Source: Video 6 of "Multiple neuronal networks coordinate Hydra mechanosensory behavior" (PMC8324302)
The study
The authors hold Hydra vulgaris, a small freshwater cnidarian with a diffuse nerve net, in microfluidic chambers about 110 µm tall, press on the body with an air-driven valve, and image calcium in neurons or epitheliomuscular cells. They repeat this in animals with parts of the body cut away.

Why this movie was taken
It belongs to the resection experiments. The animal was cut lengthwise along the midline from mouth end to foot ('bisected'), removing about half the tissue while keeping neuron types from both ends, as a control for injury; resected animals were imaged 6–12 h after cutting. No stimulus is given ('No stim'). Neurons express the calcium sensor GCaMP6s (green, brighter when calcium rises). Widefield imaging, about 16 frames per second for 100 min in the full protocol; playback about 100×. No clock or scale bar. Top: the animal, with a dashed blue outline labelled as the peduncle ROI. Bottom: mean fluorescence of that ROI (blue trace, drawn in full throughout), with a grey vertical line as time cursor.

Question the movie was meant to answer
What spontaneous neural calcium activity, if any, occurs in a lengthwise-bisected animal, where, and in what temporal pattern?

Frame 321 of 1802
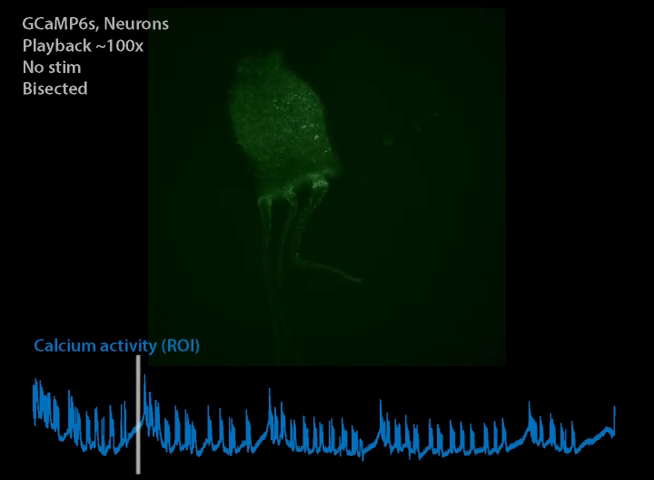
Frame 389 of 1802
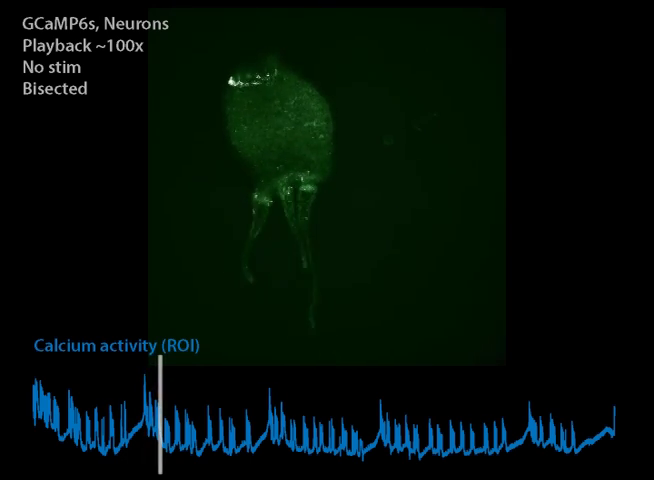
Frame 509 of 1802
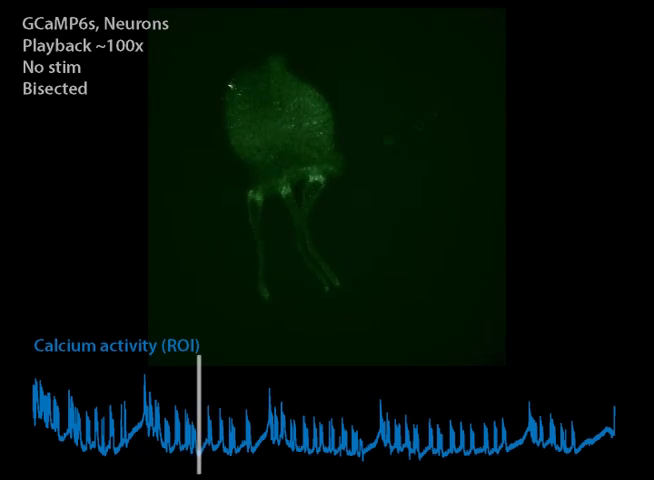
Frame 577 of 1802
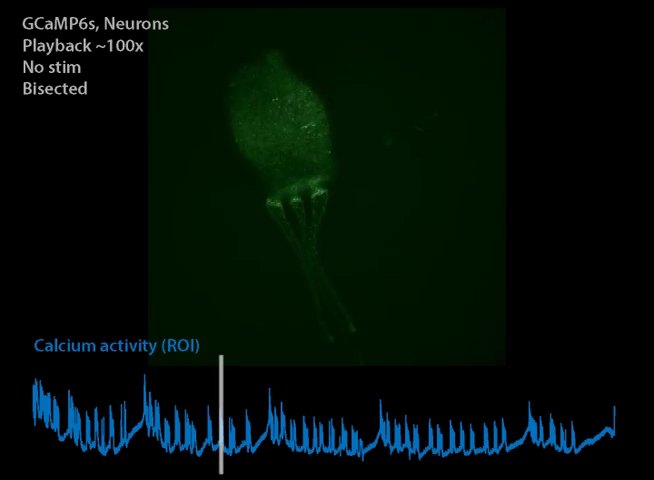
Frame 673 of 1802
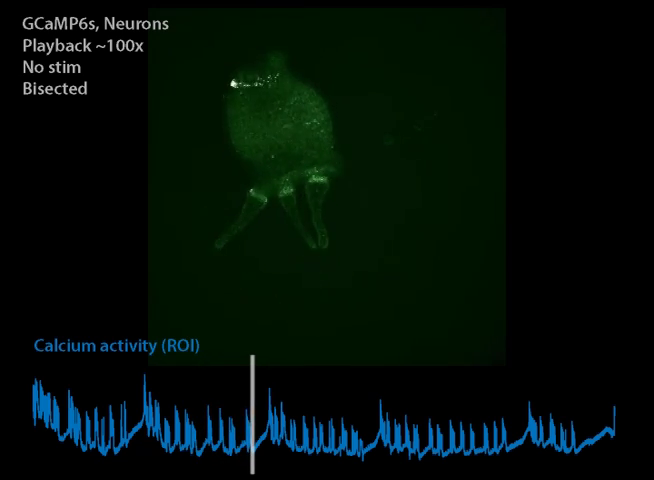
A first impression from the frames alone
Large bursts begin when the column has slimmed to a similar width each time. The notes report that each of four large bursts starts at about four fifths of contracted width, after slimming that takes minutes while the peduncle row is dark (examples before 389, 713 to 781, 1073 to 1081, 1521 to 1543). The intervals between bursts vary (19 to 26 minutes), so a body-state trigger would fit better than a fixed timer. Inference: tissue stretch or water accumulation could bring the contraction-burst network to threshold, which is attractive given the study's mechanosensory topic. Correlation with shape does not show cause, because slimming and recovering neural excitability could both simply follow time since the last bout.

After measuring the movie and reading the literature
Slow body stretches end in firing, without threshold
In a half-animal Hydra four of five long quiet stretches ended in nerve firing at nearly the same body width, but 38 of 42 bouts began with the body wide, the fifth stretch passed that width without firing, and a headless animal could stay stretched for minutes before firing, so a set body width is unlikely to be the trigger.

No experiment here holds body width fixed, and there is no second unstimulated bisected neuron movie, so cause is untested. What can be checked is whether a fixed width goes with firing.

The slimming is real. In this lengthwise-cut Hydra the column measures 81, 81, 82 and 79 pixels just before firing at frames 349, 737, 1081 and 1541, about four fifths of its contracted width. The foot and tentacle bases move apart, so this is elongation.

Three corrections weaken the story. First, these four bouts are not consistently larger as neural events (86th, 79th, 14th and 38th percentile of peduncle brightness). The tall trace peaks ride on a slow rise of the ROI mean while the neurons are dark, which I read as tissue changing shape inside a fixed ROI. Second, 38 of 42 scored bouts begin without strong slimming. Third, one of five elongations, from frame 1681, passes 82 pixels about 147 seconds before the end and reaches 78 without firing in the sampled frames.

Headless Video 8 agrees, in one animal: 7 of 12 scored bouts start at nearly full width, and in 3 of 5 elongating gaps the column stays near its minimum for three to five minutes before firing. Headless animals lack oral neuron types, so this does not transfer automatically. The whole animal of Video 2 fires regularly with little slimming.

Some measurements lean the other way. Firing hazard is somewhat higher when the body is narrow, in Video 6 (p=0.30) and Video 8 (p=0.20), unmatched for time, and four bursts came within 27 seconds of crossing 82 pixels. Once time since the last bout is included, width adds almost nothing in Video 6, but only four events inform the narrow range. A soft stretch effect remains possible.

Gaps with elongation are longer in both resected animals. I first took this as elongation delaying firing. A landmark comparison supports that in three of five Video 8 episodes and not consistently in Video 6, so direction is open. The simplest reading is that long gaps let the column reach a limited extension range, giving similar widths. That the limit is mechanical, or elongation active, is inference.

The source paper plots intervals and rates, not width before spontaneous bursts. Yamamoto and Yuste (PMC7452734) already measure width at the end of elongation and propose mechanoreceptors as the trigger. The observation is partly right; the threshold is not supported.

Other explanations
Fixed body-width trigger. For: CV 1.6% in 4 of 5 episodes. Against: the fifth episode, the minutes-long plateaus in 3 of 5 Video 8 gaps, 38/42 bouts at wide body. As a strict rule about 0.03; as a soft, probabilistic bias about 0.15 (see hazards under AGAINST).

Elongation suppresses or postpones the next bout. For: elongating gaps are longer (Video 6 200-253 s against median 93 s, p=0.001; Video 8 560-760 s against 53-400 s, p=0.005). Against: these classes are post hoc and a long gap gives more time to elongate. A landmark test (time left after slimming began, against gaps still quiet then) supports delay in 3 of 5 Video 8 episodes (longer than 9/10, 7/8 and 2/2), fails in one (1/3), has no comparator in one, and gives no consistent effect in Video 6. About 0.12; my first draft claimed this and it is withdrawn.

Slimming is a passive function of time since the last bout. For: Video 6 courses overlap early (a check plot). Against: in Video 8, 6 of 7 non-elongating gaps stay wide through 240-400 s, while elongating gaps cross 0.95 at 200-427 s, so onset is variable. Overlaps with the best reading; as sole account about 0.07.

Swelling or water accumulation. The column narrows and projected area does not clearly rise; volume is unmeasurable in one plane. About 0.03.

Bleaching or segmentation artefact: explains fixed-threshold drift, not the narrowing seen by eye.

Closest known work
PMC7452734 (opened), Yamamoto & Yuste 2020, is nearest. Same: a spontaneous elongation-contraction cycle; column width from an ellipse fit, lowest width per cycle (end of elongation); a proposed model in which water accumulation activates mechanoreceptors that trigger contraction. The first reader's idea is thus already proposed. Different: intact mounted animals; in the passages read, no burst-by-burst width test. Left as new: only the observation in one bisected animal that 4 of 5 elongations end at a matched width, plus the counterexamples.

PMC7934974 (opened by keyword): CB network with contraction, RP1 with elongation or rest; no width threshold.

PMC8144215 (opened by keyword): peduncle circuit fires first at contraction-burst onset; no prior-width measure.

PMC8664257 (abstract only): osmotic stretching of regenerating spheroids; different system.

Dupre & Yuste 2017 and Passano & McCullough 1963: seen only as cited.

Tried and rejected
Withdrawn on checking: the draft claim that elongation delays the next bout; the landmark test is mixed in Video 8 and inconsistent in Video 6.
Fixed-threshold segmentation (36/40/44) drifted with bleaching, replaced by adaptive width.
Printed-trace onsets, offset from pixels.
Hazard model with width change: gains about 3.3 log-likelihood units with positive sign, probably contraction beginning at the detection edge.
Video 7: a first pass gave more onsets at widths below 95 px (28 in 173 samples) than above (18 in 252), against my reading; restricted to at-risk samples and split by valve state there is no consistent trend (after valve 0.69, 0.45, 0.54 per min from narrow to wide; during valve 0.96, 1.29, 1.05; before valve 1.80, 0.64, 1.50; few events). Valve presses, bending and overlay confound it.
Video 14 segmentation failed.
Frames before 93 carry the ROI overlay and were excluded from bout scoring.

